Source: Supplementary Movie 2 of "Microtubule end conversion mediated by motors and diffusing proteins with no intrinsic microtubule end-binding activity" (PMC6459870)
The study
The authors use purified proteins, with no cells, to ask how two kinetochore components, the plus-end-directed kinesin CENP-E and the microtubule-binding Ndc80 complex, interact with microtubules when placed together on a bead surface.

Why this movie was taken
It is the two-protein condition of the bead assay, for comparison with beads carrying CENP-E alone. Beads about 1 µm wide are fixed to the coverslip and coated with GFP-tagged truncated CENP-E (Xenopus motor domains, no tail) and GFP-tagged human Ndc80 Broccoli. Green is GFP on the beads and does not separate the two proteins. Red is HiLyte647-labelled, GMPCPP-stabilised microtubules made from bovine brain tubulin; the two ends are not marked differently. ATP is present as fuel for the motor; no soluble tubulin is added in this assay. Single panel, epifluorescence; the methods give one microtubule image every 4 s, and the movie plays 65 times faster than real time. No clock is printed. Scale bar 3 µm.

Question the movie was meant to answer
How do microtubules behave over time on beads carrying both CENP-E and Ndc80?

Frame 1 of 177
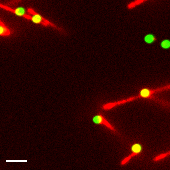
This is a stripped-down kinetochore: beads fixed to the coverslip carry CENP-E, a kinesin that uses ATP to walk toward microtubule plus ends, and Ndc80, which binds the microtubule wall but has no motor activity. In dividing cells, kinetochores often first catch a microtubule by its side and later hold it by its plus end. Because these beads cannot move, a walking CENP-E should instead slide the microtubule past the bead, minus end leading, until the plus end arrives. The test is whether the pair then lets go or keeps hold. GMPCPP stabilises the microtubules and no free tubulin is present, so a change in the length projecting from a bead should reflect sliding, pivoting or detachment rather than growth or shortening.

Several beads have already captured microtubules. One to the right is bound along a microtubule's wall, with polymer projecting on both sides. The central bead has polymer on one side only, so it probably holds an end or near-end, though which end is unknown. Its microtubule fades away from the bead, probably because it tilts out of focus; the thick stretch nearby may contain several microtubules. Two other beads carry almost none. A single frame cannot show whether the motors are sliding anything yet.

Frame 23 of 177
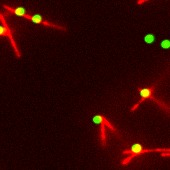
CENP-E is now visibly sliding microtubules past the fixed beads, and on the central bead one slide ends in a hold rather than a release. That bead caught a new microtubule by its side, with polymer projecting both ways. The microtubule then ran through at roughly 0.1 µm/s until it projected about 4 µm on one side only. Its length has since barely changed, and it stays attached beside the original microtubule. The held end is probably the plus end, inferred from the motor's direction, since the ends are unmarked. Ndc80 may supply the grip, but this movie alone cannot assign it.

Other beads are at earlier stages. The right-hand bead's microtubule pivots, then its near arm halves from about 6 to 3 µm, drawn in as a trailing end would be. The lowest bead captures a microtubule that later emerges on its far side, while its short original one remains. The upper pair shares a microtubule that advances at one end and draws in at the other.

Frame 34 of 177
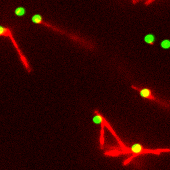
CENP-E keeps sliding microtubules until their trailing ends reach a bead, and the outcome now depends on the bead. The upper pair's shared microtubule moves about 5 µm in 44 s, near 0.11 µm/s, gaining in front what it loses behind, as sliding predicts. Its trailing end passes the first bead without being kept, perhaps because motors on the second bead pull it away, and it now projects from one side of the second. The bead at the left edge has likewise drawn in its upper arm.

The right-hand bead reaches the same stage. Its short arm swings round and is drawn in by about frame 30, while the far arm, long and out of focus, swings the opposite way about the bead. Opposite swings mark the two arms as one microtubule, and the far arm stays on the bead once the short one is gone, so its trailing end has probably been caught. A second microtubule starts to slide slowly out of the same bead. Whether these new end contacts last is still open.

On the central bead, the downward microtubule stays held. The original one comes into focus as far as the lowest bead, which has probably captured it too, with faint polymer continuing beyond that bead. A stub emerges beyond the central bead, as expected if motors have begun to push this microtubule along its wall. The lowest bead gathers more microtubules.

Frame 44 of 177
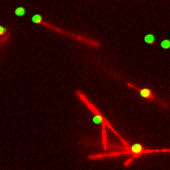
The central bead is holding one microtubule while sliding another, so CENP-E remains active there beside a stable attachment. The stub beyond the bead starts slowly, near 0.05 µm/s, then runs out to about 5 µm at roughly 0.13 µm/s, while the stretch toward the lowest bead thins. The stretch still bridging the beads is probably the tail of this same microtubule: the faint polymer beyond the lowest bead retreats as the stub advances. The central contact is therefore along the wall and mobile. Motors on the lowest bead may help push, or resist during the slow phase. The downward microtubule keeps its length.

The lowest bead also slides a microtubule, whose left arm gains about 2 µm, while its short lower arm stays put.

The second upper bead keeps its microtubule after the slide, strengthening the case for end retention. At the left edge, the long arm swings out of focus; a faint stretch still touches the bead, suggesting pivoting, though partial loss cannot be excluded.

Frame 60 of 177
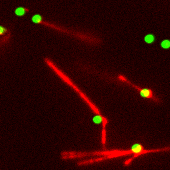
CENP-E on the central bead has now slid a long microtubule almost to its trailing end. The leading arm grows from about 5 to 11 µm in 64 s, near 0.1 µm/s, while the trailing arm shortens by a similar amount. Its end comes clearly free of the lowest bead around frame 51, yet sliding continues, so motors on the central bead can drive it alone. Less than a micrometre still projects behind; whether the bead keeps this end is the next test. The downward microtubule stays attached beside it.

On the lowest bead, the left-hand polymer advances about 3.5 µm more, near 0.06 µm/s, and splays into several arms, at least one pivoting into focus. The right-hand bead slides its microtubule at only about 0.025 µm/s, perhaps slowed by Ndc80 drag or by other attached microtubules. The second upper bead still holds its microtubule at nearly constant length, while the free portion swings, strengthening the case for durable end retention.

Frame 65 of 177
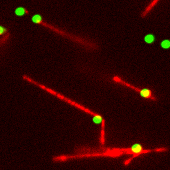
CENP-E has now carried the central bead's long microtubule to its trailing end, and the bead keeps it. The tail is drawn in by about frame 62, and the leading arm then stops lengthening, at roughly 12 µm. Over the next 12 s this microtubule swings through about 20°, tilting out of focus and back, yet its base stays on the bead. A wall contact that has become a tethered, flexible end contact explains this, with thermal motion probably driving the swing. The retained end is probably the plus end, and Ndc80 may prevent release, but 12 s is too short to call the hold durable. The downward microtubule remains attached beside it.

The lowest bead still slides polymer at about 0.06 µm/s: a left arm gains roughly 1.2 µm as the right-hand end is drawn into view, while another left arm swings out of focus. The right-hand bead keeps its slow 0.02 µm/s, its rear stub shortening. The second upper bead retains its microtubule. A microtubule newly appearing near the bare beads touches neither.

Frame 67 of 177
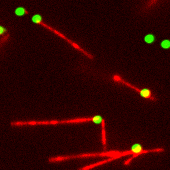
The central bead keeps its end-held microtubule through a much larger swing, which supports a flexible tether at or very near its tip. In 8 s the microtubule pivots through about 33°, tilting out of focus midway, yet stays near 12 µm long with its base on the bead. Sliding has therefore stopped while the contact still allows rotation. Thermal motion, perhaps helped by weak flow, probably drives the swing. The hold has now lasted about 20 s since the tail was drawn in. Ndc80 may provide it, though the end is unmarked and CENP-E could contribute.

The second upper bead behaves alike: its microtubule swings about 10° at constant length, roughly 9.5 µm. On the lowest bead CENP-E still slides polymer near 0.06 µm/s, the left arm gaining about 0.5 µm as the right end retreats similarly, while another arm pivots into focus. The unbound microtubule near the bare beads drifts out of focus, as expected without a tether.

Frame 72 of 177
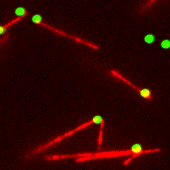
The central bead keeps its end-held microtubule for about 40 s after sliding ended, strengthening the case that wall capture has become a lasting, flexible tip tether. The microtubule pivots about 25°, mostly in the last 4 s, while its base stays on the bead. Its far end fades, so its slightly shorter visible length fits tilt rather than renewed sliding. The second upper bead's microtubule also swings by about 10° at constant length.

On the lowest bead, CENP-E slides polymer about 0.5 µm in the first 4 s, then nearly stalls: the left tip and right end both barely move for 16 s. Ndc80 drag or opposing motors on bundled microtubules could cause this pause. The right-hand bead keeps its slow pace, about 0.025 µm/s, and has nearly drawn in its rear stub, so its own test of end retention is near.

A microtubule also comes into focus bridging the left-edge bead and first upper bead, joining the stub already there. It was probably tethered out of focus, though fresh capture is possible.

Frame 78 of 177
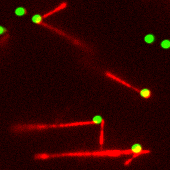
CENP-E probably passes a short microtubule along the upper beads, from one to the next. The microtubule bridging the left-edge and first upper beads leaves the former, then crosses the latter at roughly 0.3 µm/s. After a brief loss of focus, one of similar length, about 4 µm, projects from one side of the second upper bead. It is probably the same one, so two beads let its trailing end go. The faster pace fits few, lightly loaded motors, with diffusion possibly helping. The second bead's contact is too new to call a hold.

The lowest bead's pause was temporary: after about 8 more seconds, sliding recovers to near 0.1 µm/s, and the left tip gains the 1.4 µm lost on the right. The right-hand bead, still near 0.02 µm/s, has almost absorbed its rear stub.

The central bead retains its end-held microtubule, now for about 64 s, through a 34° swing at nearly constant length. Its downward microtubule and the second upper bead's long one also stay attached.

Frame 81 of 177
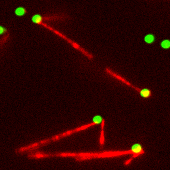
The newest contact on the second upper bead is now behaving like a flexible tether. The short microtubule handed there pivots by about 20° and tilts out of focus, yet its base stays on the bead and its length remains about 4 µm. That fits retention at or near an end, but about 12 s is too brief to call it durable. The long microtubule beside it comes back into focus at about 9.5 µm, so one bead can hold at least two.

The central bead's end-held microtubule swings about 15° at roughly 12 µm, extending the hold to about 76 s. Neither tether shows renewed sliding.

CENP-E still works on the lowest bead: its polymer's right end is drawn in by about 0.8 µm as the left tip gains a similar amount, near 0.07 µm/s. Only about half a micrometre projects behind, so that bead will soon test end retention too. The right-hand bead's rear stub has disappeared and its leading arm, about 6 µm, has nearly stopped lengthening, so this slow slide has probably reached its trailing end as well.

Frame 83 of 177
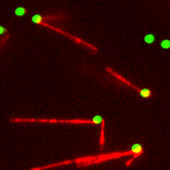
The tip tethers on two beads outlast further free swinging, so these contacts look durable yet flexible. The central bead's end-held microtubule tilts out of focus, then comes back pivoted by about 22°, nearly all within the last 4 s. It still measures about 12 µm and its base stays on the bead, about 84 s after sliding ended. The downward microtubule on the same bead hardly changes angle, so it probably has additional contacts, perhaps with the coverslip. On the second upper bead, the short microtubule comes briefly into focus at about 4 µm and fades again, now held for about 20 s; the long one swings about 8° at constant length.

On the lowest bead, CENP-E has now drawn in the long polymer's rear stub, so its trailing end has probably reached the bead. The curved polymer left on that side runs on into the short lower arm, which has not moved. The left-hand bundle pivots about 8° together for now. The right-hand bead shows no measurable sliding at about 6 µm, so this microtubule too has probably changed from sliding to end-holding.

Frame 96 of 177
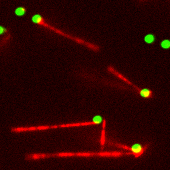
CENP-E on the lowest bead now slides its short microtubule, which had sat still for more than five minutes, just after the long polymer beside it stops. The lower arm begins to draw in around frame 86 and nearly disappears over about 40 s, near 0.04 µm/s, while a faint tip emerges on the far side of the bead. One end retreating as the other advances marks transport rather than rotation. Why it starts now is not shown; motors freed from the long microtubule, or removal of an obstruction, are guesses.

The long polymer has reached its trailing end and is probably held there: its left arm pivots but stays near 16 µm for about 50 s. A second microtubule, about 8.5 µm long, separates from this bundle and swings roughly 25° within 8 s before tilting out of focus, so the two share a bead but can pivot independently.

The central bead's tether, about 12 µm long, swings about 19° and returns, its hold now about 136 s. The second upper bead keeps its long microtubule; its short one is last clear 8 s ago. The right-hand bead's arm keeps its length of about 6 µm.

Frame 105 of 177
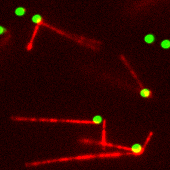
The microtubules have mostly stopped sliding and now swing on their bead contacts, as expected if wall transport has given way to flexible holding. The lowest bead finishes sliding its short microtubule: the far-side arm lengthens and comes into focus by frame 101 at about 3 µm, the lower arm is gone, and the length then stays constant, so its trailing end is probably held too. The 16 µm and roughly 8 µm arms on the same bead keep their length.

The central bead keeps its roughly 12 µm microtubule through swings of nearly 20°, about 170 s after sliding ended. The right-hand bead's microtubule, nearly still at first, pivots about 25° in the last 12 s at near-constant length, about 6 µm, which supports an end contact, though residual signal behind the bead could hide a short tail.

On the second upper bead, a short microtubule of about 3.8 µm comes into focus beside the long one, pointing the opposite way to when last clear. It is probably the one handed over earlier, now held for about 108 s. Its angle then stays fixed, so its far tip may touch the glass.

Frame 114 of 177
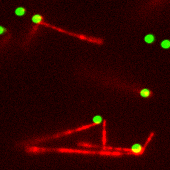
End-holding continues with no measurable sliding, and the swings now look thermal. The central bead keeps its roughly 12 µm microtubule at constant length, about 208 s after sliding ended. It jumps about 20° in 4 s, then swings back through about 30°. Late on, the lowest bead's 16 µm arm swings the opposite way, which argues against a shared flow.

On the right-hand bead, the 6 µm microtubule pivots about 30° in 4 s, roughly what thermal rotation predicts for a shorter tethered rod. It then fades near its base, so tilt out of focus is likely, but release cannot be excluded. The longer microtubule, mostly out of focus, whose short arm this bead drew in early on, is still there, held for over 300 s; it may have slowed the shorter one's sliding.

The second upper bead keeps its long microtubule. Its short one wavers and tilts away with its base still attached after about 144 s, so any contact of its far tip with the glass was not lasting. Ndc80 probably contributes to these durable holds, but separating its role from CENP-E's needs the CENP-E-only beads.

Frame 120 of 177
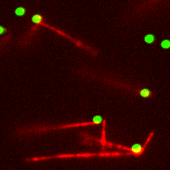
End-holding persists with no measurable sliding: the visible microtubules have run out of wall on the bead side, while their contacts still permit rotation. The central bead's microtubule swings up nearly 30° over 8 s, back about 20° in the next 4 s, then up again, tilting through focus with its base attached. These reversals fit thermal motion on a flexible tether, now held for about 232 s. The second upper bead's long microtubule swings about 12° at constant length; its short one sharpens briefly, then tilts away, held for about 168 s.

On the lowest bead, the 16 µm arm pivots about 8° in 4 s without shortening, while the short arm on the far side, transported there earlier, stays fixed. Separate movement fits two microtubules on one bead; the short one may also touch the glass.

The right-hand bead's 6 µm microtubule stays out of focus, so tilt and release cannot be told apart here; its longer, out-of-focus one remains.

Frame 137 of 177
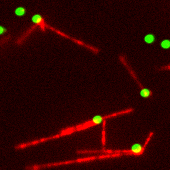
CENP-E on the central bead is still active: it captures a second microtubule by its wall and pulls it off another bead. The right-hand bead's long microtubule, held out of focus for about 400 s since its short arm was drawn in, comes into focus at about 10.5 µm and swings by roughly 45° at constant length, behaving as end-held. Once it swings onto the central bead it slides, its leading arm growing from about 3 to 5.5 µm within 12 s, at 0.15–0.2 µm/s, and its trailing end leaves the right-hand bead about 8 s after capture. Motors can therefore probably overcome an end-hold, although a coincident release is possible. CENP-E should push a microtubule away from its plus end, so this direction suggests the right-hand bead held the plus end; the same end trailed when that bead slid it earlier, which agrees. The motors had probably lacked new wall to walk on.

The right-hand bead's roughly 6 µm microtubule returns to focus, so it had probably tilted away rather than detached. The central bead keeps its 12 µm microtubule, now for about 300 s, alongside the newcomer. The second upper bead gains a very short arm that shows first on one side and then on the other, probably a fresh capture that slides or pivots across.

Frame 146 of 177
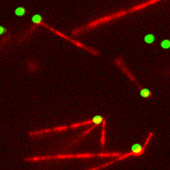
CENP-E on the central bead slides the newly captured microtubule all the way to its trailing end. Over 36 s the leading arm grows steadily from about 5.5 to 9.7 µm, near 0.12 µm/s, while the roughly 5 µm tail is drawn in, disappearing in the last 4 s. Conserved total length confirms transport. The arriving end is the one the right-hand bead released, probably the plus end. The base remains on the bead, but a hold cannot yet be judged.

The same bead keeps its 12 µm microtubule, now for about 336 s. This microtubule swings by 10–15° away from the sliding one, so neighbouring contacts act independently: one is held while motors move another.

The lowest bead's shorter left arm likewise pivots more than 20° separately from the long one. On the second upper bead, the recently gained arm disappears, so I cannot call it retained; its two older microtubules remain, as does the right-hand bead's. A long, probably unbound microtubule drifts into focus nearby.

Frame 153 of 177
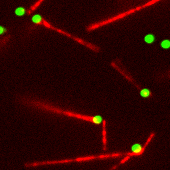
CENP-E finishes transporting the newcomer on the central bead, which now probably has it in an end-hold beside the older microtubule. The leading arm gains a last 0.5 µm in about 4 s, to roughly 10.3 µm, nearly its full length, as the segment crossing the bead is drawn through. Both microtubules then swing and overlap. One of about 12 µm tilts and pivots by roughly 30° from its bead contact, probably the older one, held for about 364 s. The newcomer is harder to follow, but a separate stub and a thickened base suggest it remains.

Elsewhere tethers swing without measurable sliding. The lowest bead's shorter arm moves through about 30°, again separately from the long one, and the right-hand bead's 6 µm microtubule pivots about 10°. On the second upper bead a stub of about 2 µm shows again beside the long microtubule from about frame 148, so the very short one had probably tilted from view, though a new capture is possible.

The unbound microtubule's tip touches the second upper bead's microtubule for at least 12 s, then leaves, without visible transport or lasting capture. Another unbound one approaches the upper pair; its capture is not yet visible.

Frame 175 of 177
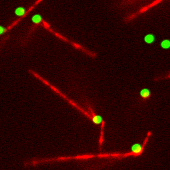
The central bead now clearly holds two long microtubules at once, confirming that CENP-E's newcomer was retained after its slide. Tilt and rotation separate the pair into arms of about 12 and 10.8 µm meeting at the bead. They later overlap and part again, with the shorter one finally tilting away, leaving a stub at its base. That puts the holds at roughly 450 and 110 s, without measurable sliding. Ndc80 probably helps keep the ends on the bead, though only the CENP-E-only beads can test this.

The first upper bead captures the approaching microtubule by its wall. The tip advances about 3.7 µm in 28 s, then nearly stalls for over 40 s before meeting the left-edge bead. CENP-E transport at about 0.13 µm/s fits, but the rear end lies outside the view, so diffusion remains possible.

Elsewhere, tethers swing at steady length. The right-hand bead's microtubule pivots about 30° and tilts out of focus: a faint streak still points from the bead, first toward the upper beads and later toward the central bead's side, so it is probably swinging on its tether rather than released.

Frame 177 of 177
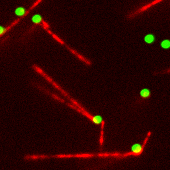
The central bead ends the movie still holding two microtubules that CENP-E carried to their trailing ends, for about 460 and 120 s. The one reduced to a stub had tilted rather than detached: the pair overlaps, then separates by several degrees, with both bases on the bead and one arm fading out of focus. The second upper bead's long microtubule pivots about 9° at constant length, and the lowest bead's long arm about 5°, while its short arm stays fixed.

At the left edge, the newly captured microtubule's tip advances by roughly 1 µm, onto that bead and out of view. This could be renewed CENP-E sliding, but tilt into focus is possible. The right-hand bead keeps a faint, out-of-focus streak at its surface, so its microtubule is probably still tethered, though only its base can be made out.

Together, beads carrying both proteins capture walls, slide them, then often keep a probable plus end for minutes. Retention is not universal: some ends were released. Ndc80's contribution still rests on comparison with CENP-E-only beads.

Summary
CENP-E, a plus-end-directed motor, slides microtubules along their walls past fixed beads that also carry Ndc80. When the trailing, probable plus end arrives, the bead often keeps it as a flexible tether. Because GMPCPP-stabilised polymer without free tubulin should barely change length, one arm lengthening as the other shortens reports transport.

During the first 5 min, several beads capture and slide microtubules, mostly at 0.02–0.13 µm/s. The right-hand bead draws in the short arm of a long microtubule by about 116 s and keeps it, mostly out of focus. The second upper bead gains an end contact around 130 s and keeps it to the end. The central bead draws in the tail of its 12 µm microtubule by about 244 s, then holds it for 460 s while it swings at constant length. The right-hand bead's shorter microtubule and the lowest bead's long one both stop sliding near 320 s, and the lowest bead slides a short one across itself by 400 s. Swinging then dominates until about 530 s, when the central bead pulls the long microtubule off the right-hand bead, finishes transporting it by about 584 s and retains it for 120 s. The movie ends near 704 s.

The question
Beads carrying both proteins capture microtubule walls, slide them, and often convert to end contacts lasting minutes. The movie answers this descriptive question clearly. Frames 44–65 show sliding to the end on the central bead, frames 65–177 its hold, and frames 133–177 a second example. The second upper bead's long microtubule supports this, keeping about 9.5 µm in frames 65, 83 and 177.

In the authors' CENP-E-only movie, fully visible beads that start with microtubules become bare and later exchange others, whereas four beads here stay occupied throughout. That contrast supports a role for Ndc80 in retention, though it is one field per condition and wandering unbound microtubules complicate the count. Retention is not universal here: the upper beads let ends go (frames 23–34 and 72–78), and the right-hand bead lost one to the central bead. Plus-end identity is still inferred from motor direction.

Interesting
First, an end-hold can probably be overcome. The right-hand bead keeps a long microtubule for about 416 s, until it swings onto the central bead, whose motors slide it and whose pull precedes release by about 8 s (frames 30–135). The same end trails on both beads, which supports the polarity assignment. I am confident of the transfer, less so of the force balance; optical trapping with varied Ndc80 density and polarity-marked microtubules would test it.

Second, the lowest bead's short microtubule sits still for about 340 s, then slides across the bead just after the long microtubule beside it stops (frames 82–101). Motors freed from the long one may have become available, or an obstruction may have cleared. The slide is clear and the link is a guess; single microtubules on beads of known motor density would test it.

Third, sliding varies about tenfold, roughly 0.02–0.3 µm/s, with a pause on the lowest bead (frames 68–74). Ndc80 drag is a good candidate, since Ndc80 is reported to impede CENP-E strongly and to resist plus-end-directed sliding more than sliding the other way (PMC12407084); motor number or opposing motors could also contribute. The variation is fairly certain, though tilt affects estimates; titrating each protein and measuring single microtubules would separate causes.

